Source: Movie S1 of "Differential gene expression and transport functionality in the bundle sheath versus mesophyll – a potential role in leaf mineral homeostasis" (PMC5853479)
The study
The authors compare gene expression and membrane transport in two leaf cell types, bundle sheath cells and mesophyll cells. They use protoplasts (cells freed of their walls by a brief enzyme treatment) from Arabidopsis thaliana, ecotype Landsberg, carrying SCR:GFP, which labels bundle sheath cells green; mesophyll cells are unlabelled.

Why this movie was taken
It documents the method for collecting individual protoplasts by hand for RNA extraction, with a homemade plastic suction pipette (tip aperture 200 µm) and as little solution as possible. The view is a single grey panel that looks like transmitted light, so GFP cannot be read from it. Elsewhere in the paper, protoplasts chosen for recordings were 25–30 µm wide (bundle sheath) or 40–45 µm (mesophyll); no label here says which type each cell is. Filmed at 4 Hz (4 frames per second); 30 frames in this file. No clock or scale bar is seen in the two frames checked.

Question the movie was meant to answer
How do the pipette, the protoplasts and other objects in the field move during the procedure, and does anything change in number, position or shape?

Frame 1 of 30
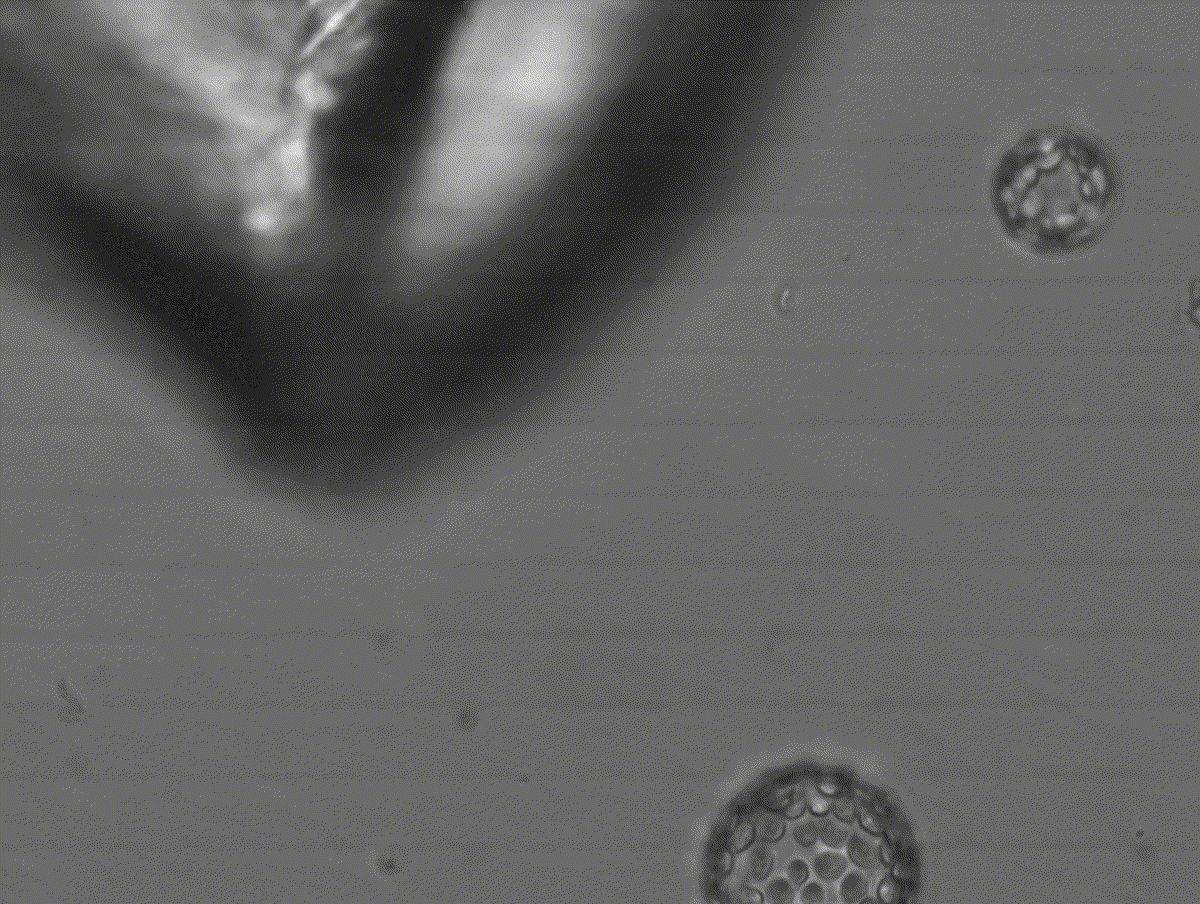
Two leaf protoplasts lie free in the bath, stripped of their walls and separated from the tissue where bundle sheath cells wrap the veins and control what passes from xylem to the photosynthetic mesophyll. With no wall to shape it or resist turgor, each cell rounds up, and its volume depends on osmotic balance across the plasma membrane. Both look intact: their outlines are smooth and circular, and their chloroplasts remain inside. In the smaller cell the chloroplasts ring a clear centre, as expected when a large central vacuole presses the cytoplasm into a thin layer under the membrane. The larger cell, cut off by the field edge, shows many lens-shaped chloroplasts, some edge-on around its rim and others face-on.

The larger cell is about 1.8 times as wide. A mesophyll cell beside a bundle sheath cell could differ that much only at the extremes of the sizes used for recordings (45 against 25 µm), so without GFP or a scale bar the pairing remains a guess. Small particles nearby are probably debris from digestion.

The blurred tip of the suction pipette is near neither cell and sits out of their focal plane. Collection has not visibly begun. The test is whether suction can lift one fragile cell whole, without bursting it or taking its neighbour, so that its RNA represents a single cell type.

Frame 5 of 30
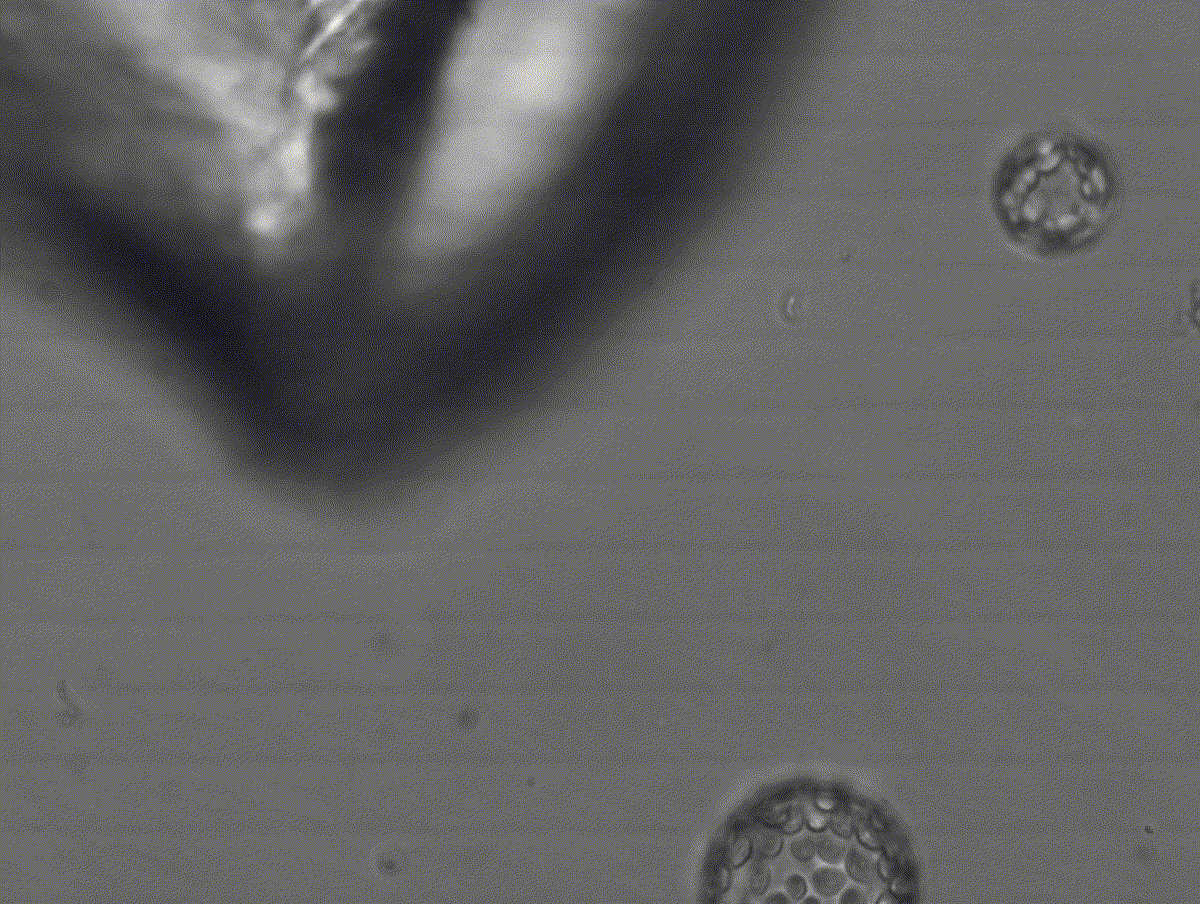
The larger protoplast is being carried passively away from the pipette, so suction is not yet capturing it. Over about a second it slides steadily by roughly 7% of its diameter, further past the field edge. Its chloroplasts keep their arrangement and move with it, so the cell is translating rather than visibly rolling, streaming internally or deforming. The smaller cell shifts only slightly, and both outlines stay round, with no sign of swelling, shrinkage or lysis.

Without its wall, a protoplast has little to anchor it, and a mature leaf cell has no means of swimming, so bath flow is the likely mover. Some loose particles also drift, generally away from the tip, each by a different amount. A moving stage would shift everything in the dish equally, so these unequal steps point to flow, either weak outflow or stirring from the pipette, whose tip barely moves, or a drift of the bath itself. Specks that stay put may be stuck to the dish or lie in the optics. The larger cell may sit in faster flow or adhere less; the frames cannot separate these.

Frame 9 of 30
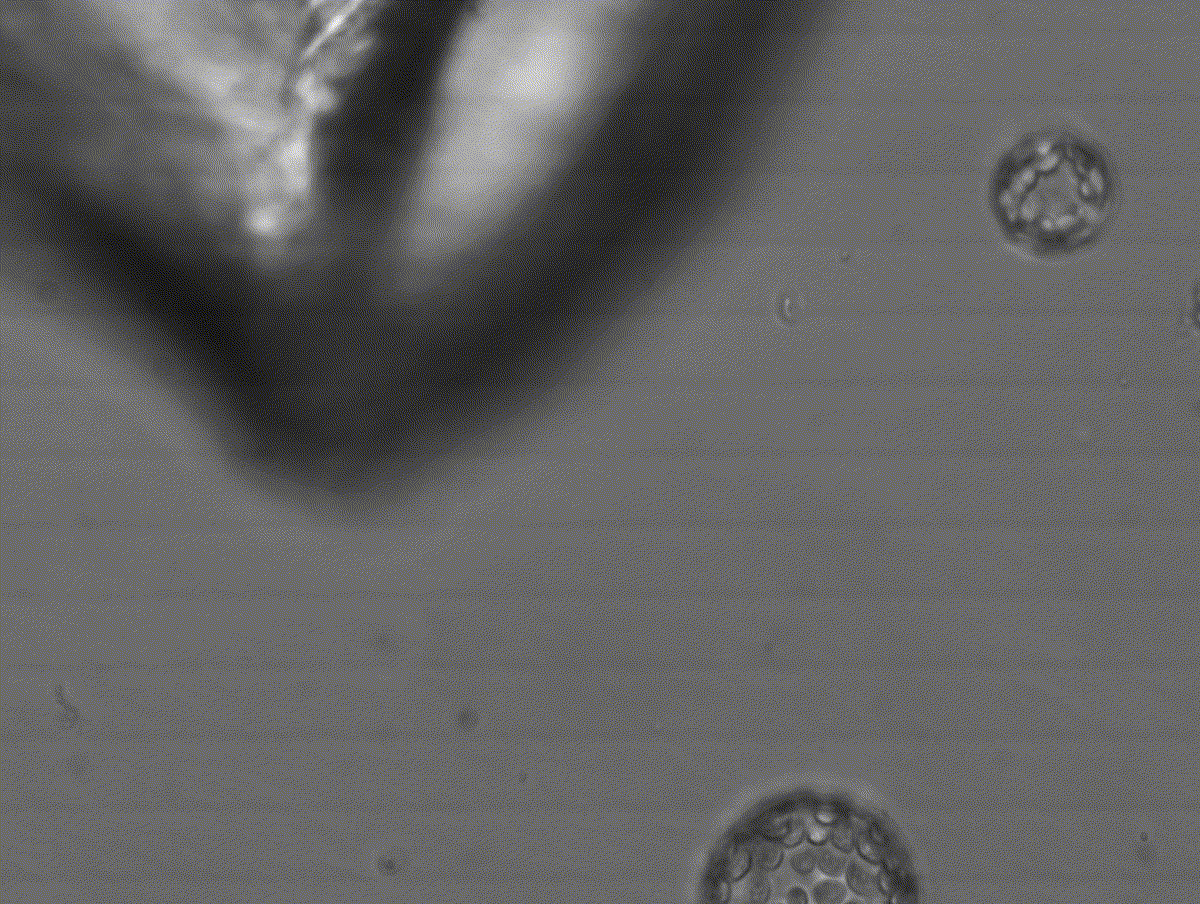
Flow near the pipette turns around in this second, and the smaller protoplast begins to feel a pull. A curved fragment between it and the pipette drifts outward for about half a second, then comes back. In the last quarter second the smaller cell, until then almost still, shifts about 2% of its diameter toward the pipette, and the chloroplasts at one side of its ring start to change their pattern, as a slight tilt would produce. This is probably the first weak suction, felt first by objects near the pipette's flank.

The larger protoplast is still uncaptured and drifts on as a passive body, another 5–6% of its diameter away from the pipette, though its steps shrink steadily. The same chloroplasts keep their places beneath its membrane, so nothing suggests rolling or rapid streaming. At this size, Brownian motion could hardly produce such a directed shift, so a fading outward drift explains it better. A speck ahead of this cell edges toward the tip, but a fragment on the pipette's far side still moves outward, so any inflow has not yet spread through the bath.

The pipette tip is almost stationary. Both visible outlines stay smooth and round, so each plasma membrane appears intact, with no visible osmotic swelling or shrinkage during this second.

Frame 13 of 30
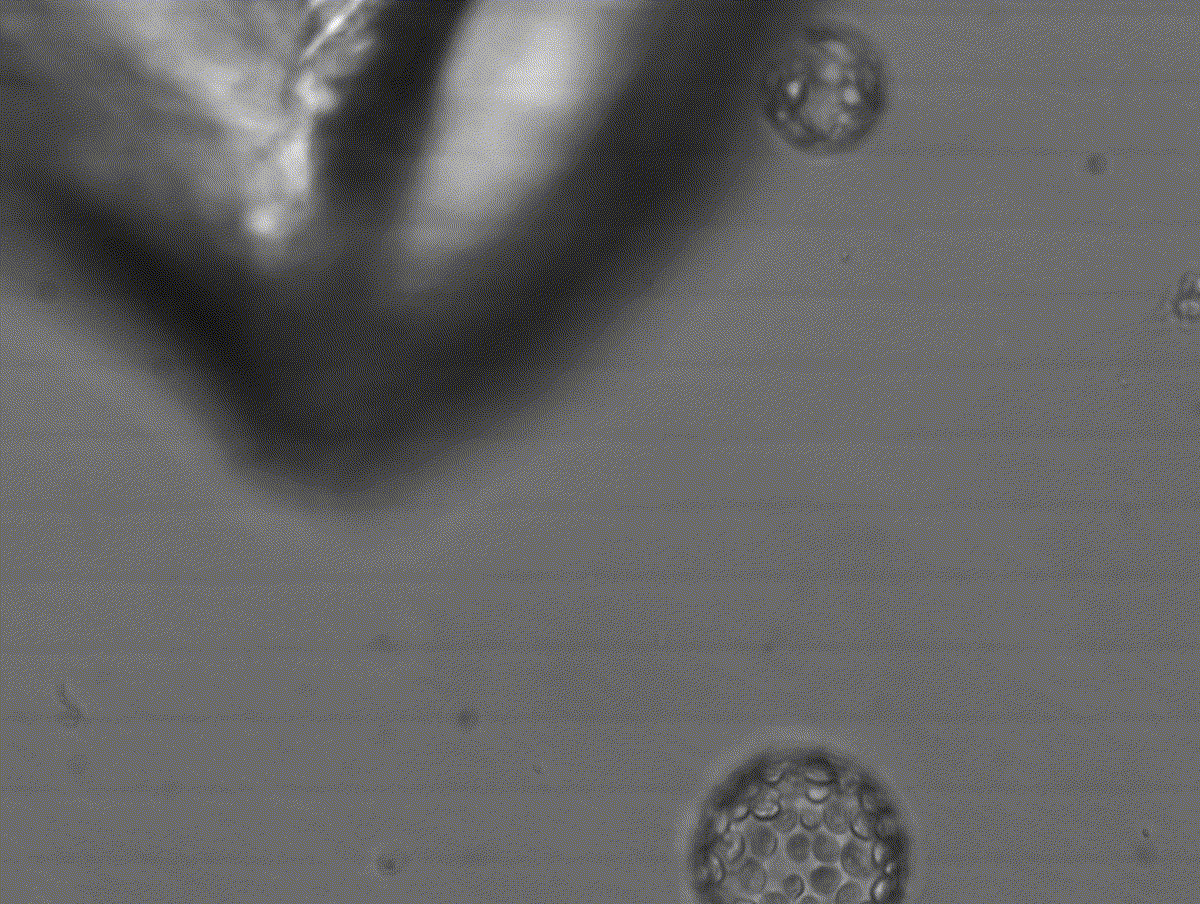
Suction now appears to be drawing in the smaller protoplast. After moving little at first, it accelerates about two of its own diameters to the pipette's flank, covering more than one diameter in the last quarter second. A loose fragment nearer the pipette moved ahead of it and vanished into the tip's shadow. The larger cell reverses its earlier drift, approaching by about a fifth of its diameter, and debris beyond the smaller cell also follows. Inflow that weakens with distance from the opening explains this well. The very unequal distances travelled, beside a nearly stationary pipette, rule out stage movement as the cause.

The smaller cell's chloroplast ring gives way to chloroplasts across its face within half a second, and a quarter second later a clear patch shows again, off-centre. That is too fast for ordinary chloroplast relocation, so the cell is probably rolling in shear. It softens slightly in focus, perhaps lifting off the dish. Both visible outlines remain round, so neither membrane has visibly ruptured, and the smaller cell is not yet seen inside the pipette.

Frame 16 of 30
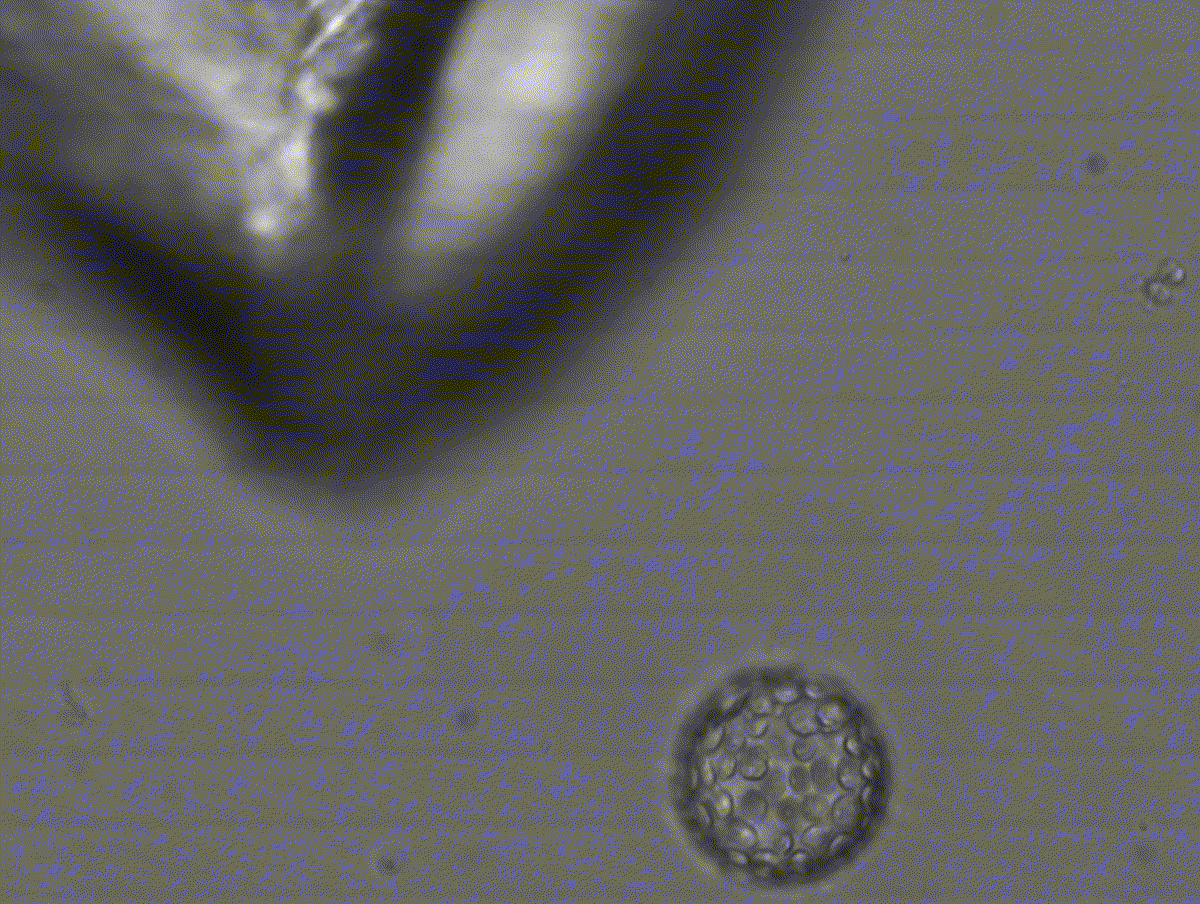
The inflow has carried the smaller protoplast out of view, leaving one cell in the field. In a quarter second it crosses the pipette's shadow by nearly two diameters, then passes the field edge. Capture is likely, but entry into the opening is not shown. No fragments or freed chloroplasts appear, so there is no sign of lysis before it disappears.

The larger protoplast follows, now wholly visible, advancing over a third of its diameter; it speeds up, then holds a steady pace. Its chloroplasts slip backward as a group relative to its outline, by a little under half to half of each advance, while others appear at the leading rim. That coherent shift means the whole cell is rolling, unlike its earlier sliding, probably because shear acts on it near the dish. Its round outline suggests the drag is too gentle to deform it visibly.

The debris cluster also approaches, so suction pulls on loose material as well as on the chosen cell, and purity depends on spacing and on stopping in time. Specks that stay fixed may be stuck to the dish or lie in the optics.

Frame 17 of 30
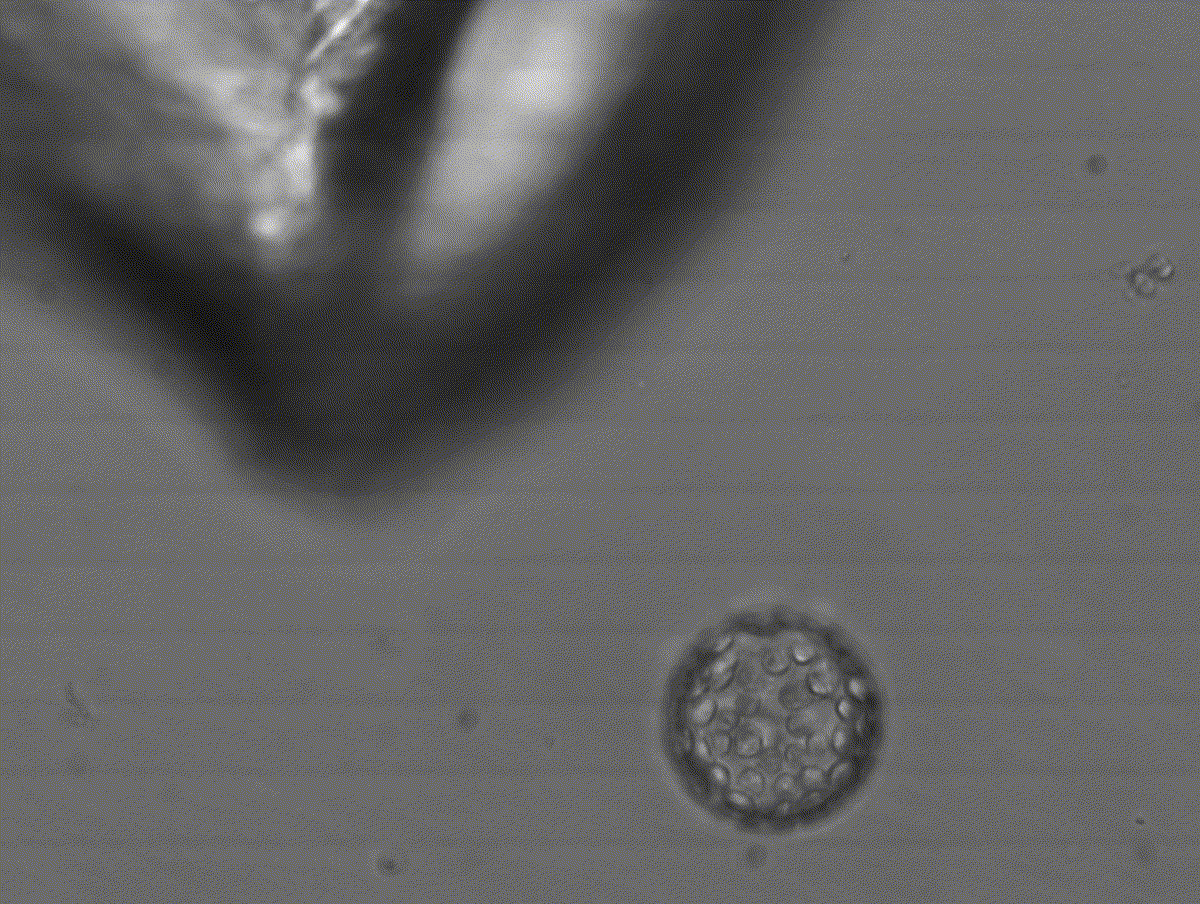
The remaining protoplast is still caught in the inflow and is moving faster, advancing about a quarter of its diameter in a quarter second, well above its average pace over the previous interval. The pipette also makes its first clear movement since suction began, a nudge of about 2–3% of the larger cell's diameter, so the operator may be starting to withdraw it. Flow toward the pipette has therefore not stopped although the first cell is already out of view, but suction and fluid displaced by the pipette cannot be separated in this step. The cell heads along the pipette's flank rather than straight at the visible point, and the debris cluster moves on a converging path, so the flow probably drains to an opening at or beyond the field edge, near where the smaller cell vanished.

Its chloroplast pattern changes too much in this step for every organelle to be followed. The best match is a backward slip of roughly half the distance the cell advances, as in the earlier steps, which fits continued rolling, probably with some slip, on the dish-facing side of the cell.

The cell stays round, with chloroplasts ranged beneath the rim and none shed, so shear has not visibly ruptured its membrane. A second, unintended capture is now a real risk.

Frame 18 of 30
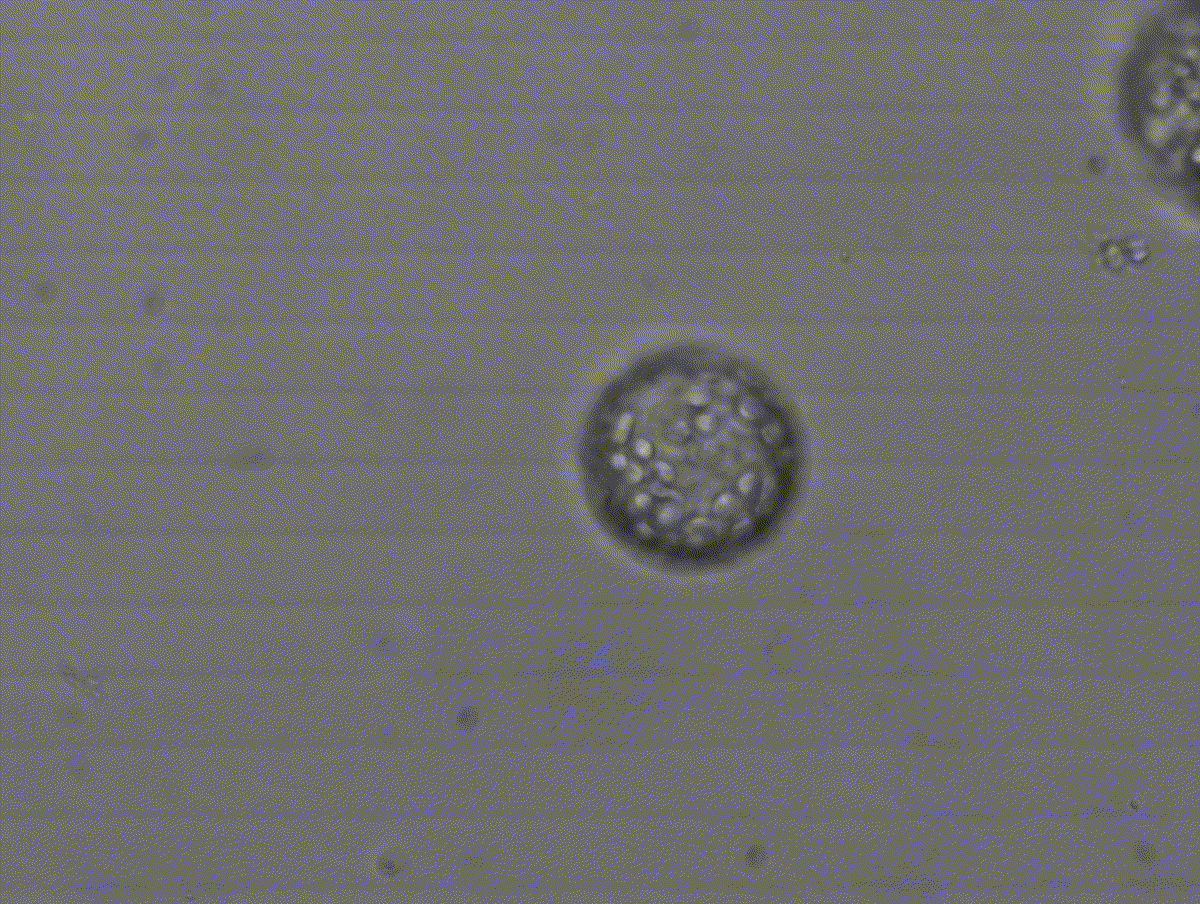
The pipette no longer occupies the field, and the large protoplast was not seen entering it. A cell of nearly the same diameter lies about 1.2 diameters from the previous position, further along nearly the same course beside the pipette's former flank. It is probably the same cell, swept by suction or by fluid dragged behind a withdrawing pipette. The step is about five times the last one, so either withdrawal drove a much faster flow or the recording skips time here. Its chloroplasts are less sharp and have a new arrangement, with a clearer centre, which would fit further rolling or a lift out of focus but leaves its identity unproven.

A second large protoplast now enters at the field edge beside the debris cluster. The cluster itself moved only about a sixth of a cell diameter and turned, so local flow is uneven or the cells ride at different heights. Both visible outlines are smooth and no chloroplasts are shed, so their membranes appear intact.

Sharper fragments shift while blurred specks stay fixed; those specks may be dirt in the optics and say little about the bath.

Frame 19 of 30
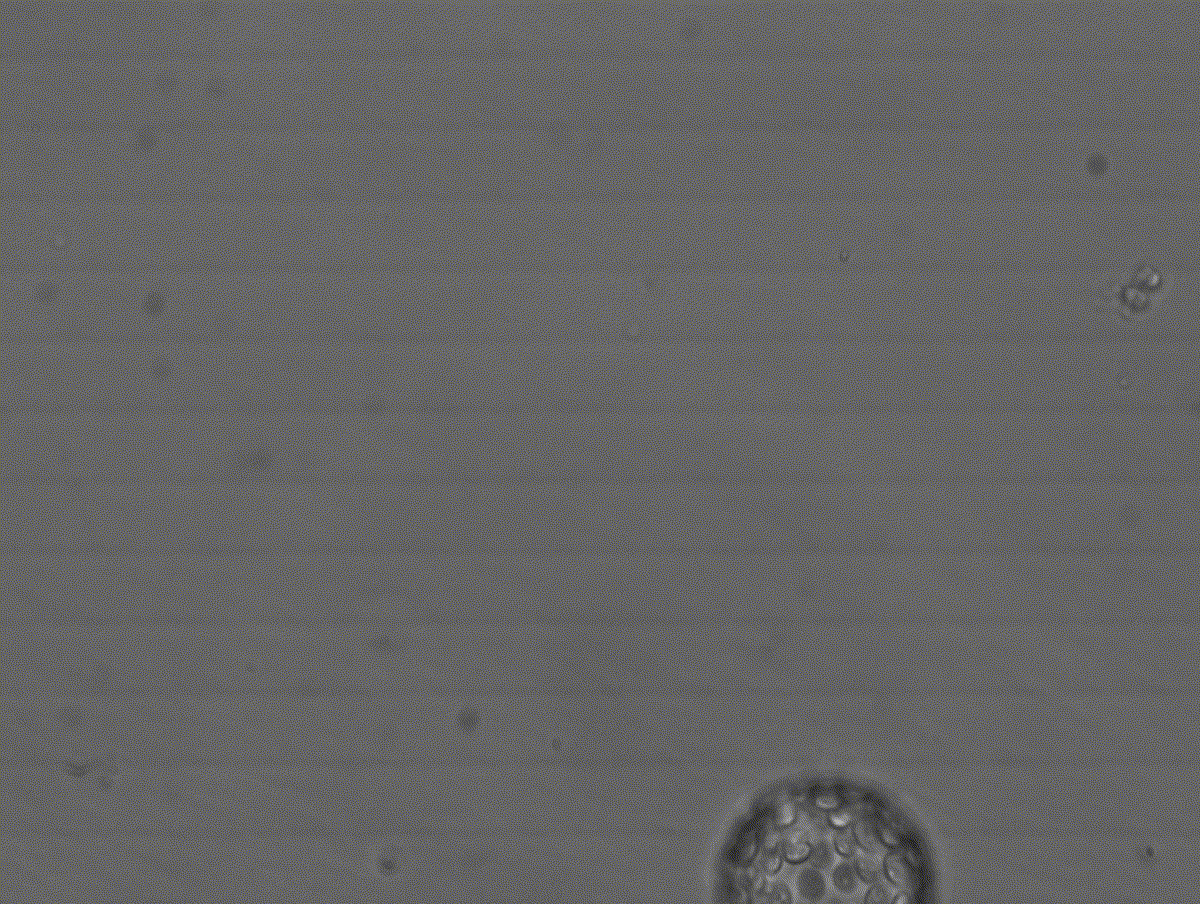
The flow has reversed and now carries the cells away from where the pipette was, although the pipette remains out of view. One large protoplast is now only partly visible at the far field edge. It is probably the same cell, displaced about two diameters, further than in the last step if frame spacing is constant, and almost back to where the large cell first lay. Return flow after the pipette was withdrawn, or a pulse of outflow from it, could do this; the frames cannot separate them. Loose specks shift in nearly the same direction by about a third of that distance, and the debris cluster turns and moves even less. Such unequal shifts argue for flow rather than stage movement. A large cell probably reaches faster fluid above the dish, whereas small fragments lie in slower fluid near it, or stick.

The second large protoplast has gone; the same drift would carry it past the edge, so its loss is not evidence of capture.

The remaining cell's chloroplasts appear in a new arrangement, some face-on and others lens-shaped along the rim. Rolling or a focus change could explain this, but identity remains unproven. Its visible outline is smooth and curved, without shed chloroplasts, so there is no sign of rupture.

